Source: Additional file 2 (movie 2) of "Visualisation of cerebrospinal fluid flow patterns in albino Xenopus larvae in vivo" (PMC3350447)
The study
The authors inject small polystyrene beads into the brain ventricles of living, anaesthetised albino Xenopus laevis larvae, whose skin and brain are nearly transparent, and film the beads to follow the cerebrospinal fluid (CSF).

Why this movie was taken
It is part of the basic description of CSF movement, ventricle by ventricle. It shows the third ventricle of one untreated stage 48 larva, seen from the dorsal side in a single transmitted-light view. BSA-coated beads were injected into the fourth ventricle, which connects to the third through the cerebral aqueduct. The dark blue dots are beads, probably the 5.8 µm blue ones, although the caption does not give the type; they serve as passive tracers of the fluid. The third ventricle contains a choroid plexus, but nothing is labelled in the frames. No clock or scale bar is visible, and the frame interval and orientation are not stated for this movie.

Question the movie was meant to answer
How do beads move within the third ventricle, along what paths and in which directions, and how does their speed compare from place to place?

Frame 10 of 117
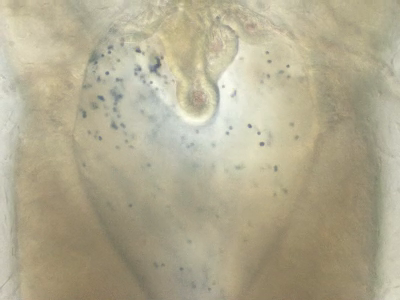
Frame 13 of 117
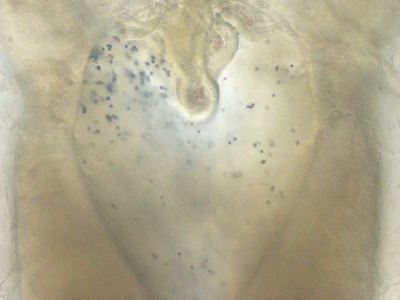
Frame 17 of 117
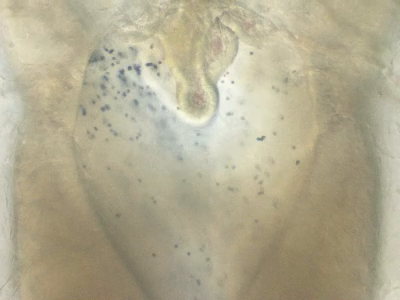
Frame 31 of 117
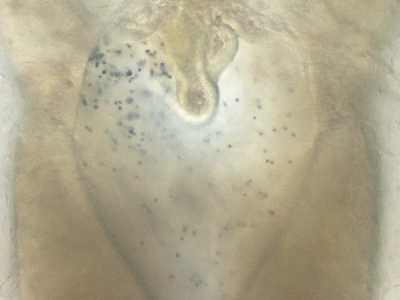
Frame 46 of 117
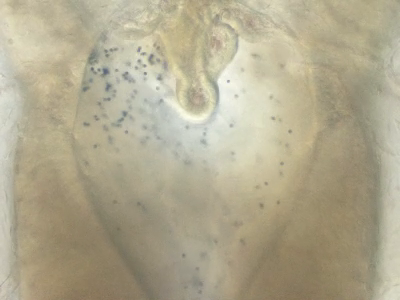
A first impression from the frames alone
The fastest current hugs the plexus flank, so the secretory organ may also act as a local pump. Seen: beads creeping in the corner gather at the plexus base, speed up along the flank to roughly twice the pace of the sparser-side return, then slow as they leave the surface. This repeats in successive batches without reversal. Known: the forebrain plexus of Xenopus laevis carries multiciliated cells by about stage 45, and Xenopus tropicalis tadpoles need cilia but not the heartbeat for this circulation (cited in the notes). Inference: plexus cilia drive a surface jet that stirs the chamber, in addition to any wall cilia. A narrow gap at the flank could also speed up fluid driven from elsewhere, and no cilia are resolved.

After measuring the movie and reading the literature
Brain fluid runs fastest beside the choroid plexus
In this one tadpole the brain fluid moves fastest close to the choroid plexus along one side and around its tip, which fits beating cilia on the plexus, and the paper's authors already reported the speed difference and offered that explanation.

The choroid plexus, which secretes brain fluid, hangs into the tadpole's third ventricle. The first reader saw beads creep in the crowded corner, speed up along the plexus flank and slow on leaving, and proposed that the plexus is a local pump.

The tests that would settle this could not be run: no cilia are visible on the plexus, depth is not recorded and nothing was perturbed. Everything here is one larva in projection.

The main pattern holds. After drift correction, beads at the left wall move at about 2 px/frame (129 tracks), cross the plexus base at 6.6 and pass the flank at about 10. Shuffled frames gave 5 tracks against 700. No reversal was seen, though some flank and tip sites could be measured in only two of three parts of the movie.

Two details change. The flank is about twice as fast as the average right-hand stream, but only about 1.3 times its core. And most beads do not simply slow: they leave focus, turn back and circulate in a closed eddy.

How closely does the current hug the plexus? At 10 of 14 sites around its outline, speed peaked within 12 px of the surface, several only weakly; at 4 it did not. The flank declines gradually, as any eddy would. Only the tip, 3 of 3 sites, has a thin fast layer. There, 17 of 27 bead steps within 8 px were fast and rightward (chance: mean 0.9, at most 3), against 3 of 178 at 16-28 px. Movie 4 repeats it, perhaps in the same animal.

The tip appears to face open fluid, so a narrow gap explains it poorly, and a maximum at the surface suggests that the surface drives the flow (inference). Plexus cilia are the natural candidate: Xenopus plexus sites carry multiciliated cells, and tadpole circulation is driven by cilia rather than the heart. A fast layer at another depth remains possible. The plexus is not the only driver: the right stream peaks away from it, and movie 4 has equally fast streams at the walls, where the authors report moving cilia.

The finding is not new. The paper says flow around the plexus was faster than elsewhere in most larvae and suggests more active plexus cilia; this movie's caption repeats the speed difference, and the Discussion proposes that the ciliated plexus patterns early flow. Figure 3b labels the plexus; Figures 2 and 4 do not address it. What remains is a profile from one larva and a corrected ratio.

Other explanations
1. Narrow-gap speed-up of flow driven elsewhere (about 15% as main cause). For: a translucent sheet lies beside the left flank and the flank profile is gradual. Against: the tip faces open fluid in this view, yet is steepest.
2. Depth effect, e.g. a fast layer near the roof seen in projection (about 15%). For: beads lose focus as they leave the flank; depth is not measured. Against: the layer follows the tip outline in movies 2 and 4, though perhaps in one larva.
3. Wall cilia alone (about 5%). For: movie 3's caption reports moving cilia on the left rear wall; movie 4 shows side-wall and right streams of 10-12. Against: does not predict a thin layer at the tip. Wall cilia probably contribute.
4. Secretion or vessel pulsation (under 5%). Against: no reversal seen, and a secreting surface would push beads outward. Neither was tested directly, and slow sampling could miss pulsation.
5. Drift or mislinking. Rejected by registration and shuffled-frame controls.

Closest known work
Nearest: PMC3350447 (source, opened): same observation and same plexus-cilia suggestion. Left as new: only a speed-distance profile in one larva, the thin layer at the tip, and a correction of the speed ratio.
PMC3848805 (passages opened; Hagenlocher 2013, X. laevis): foxj1 and multiciliated cells at plexus sites; bead movement easiest to see at the lateral/third and fourth ventricle plexus; 160 um/s at the anterior plexus, 450 um/s at the hindbrain roof; slower flow after foxj1 loss. Differs: the loss was measured in the fourth ventricle.
PMC6470164 (passages opened): separate flow fields; says ciliated plexus surface and secretion are hard to tell apart near the fourth-ventricle plexus.
PMC7731788 (passages opened): cilia, not heart, drive X. tropicalis flow.
PMC4325912 (passages opened): mammalian plexus cilia move only transiently and poorly aligned, so no generalisation to mammals.
PMC7017332 (search result only): review of cilia-driven third-ventricle flows.

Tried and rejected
First correlation map gave no usable vectors beside the flank and made the right stream look fastest; registered frames, smaller windows and a wider search recovered the flank. Automatic tracking failed in the turning flank zone and left a few long straight links that look false. Surface speeds of 15-18 on the upper flank lie at the edge of the search range or have weak peaks and are not used. The idea that the whole outline carries a thin surface layer was rejected: only the 3 tip sites fall steeply, and 4 of 14 sites peak elsewhere. No conversion to um/s. Movie 3 could not be decoded.

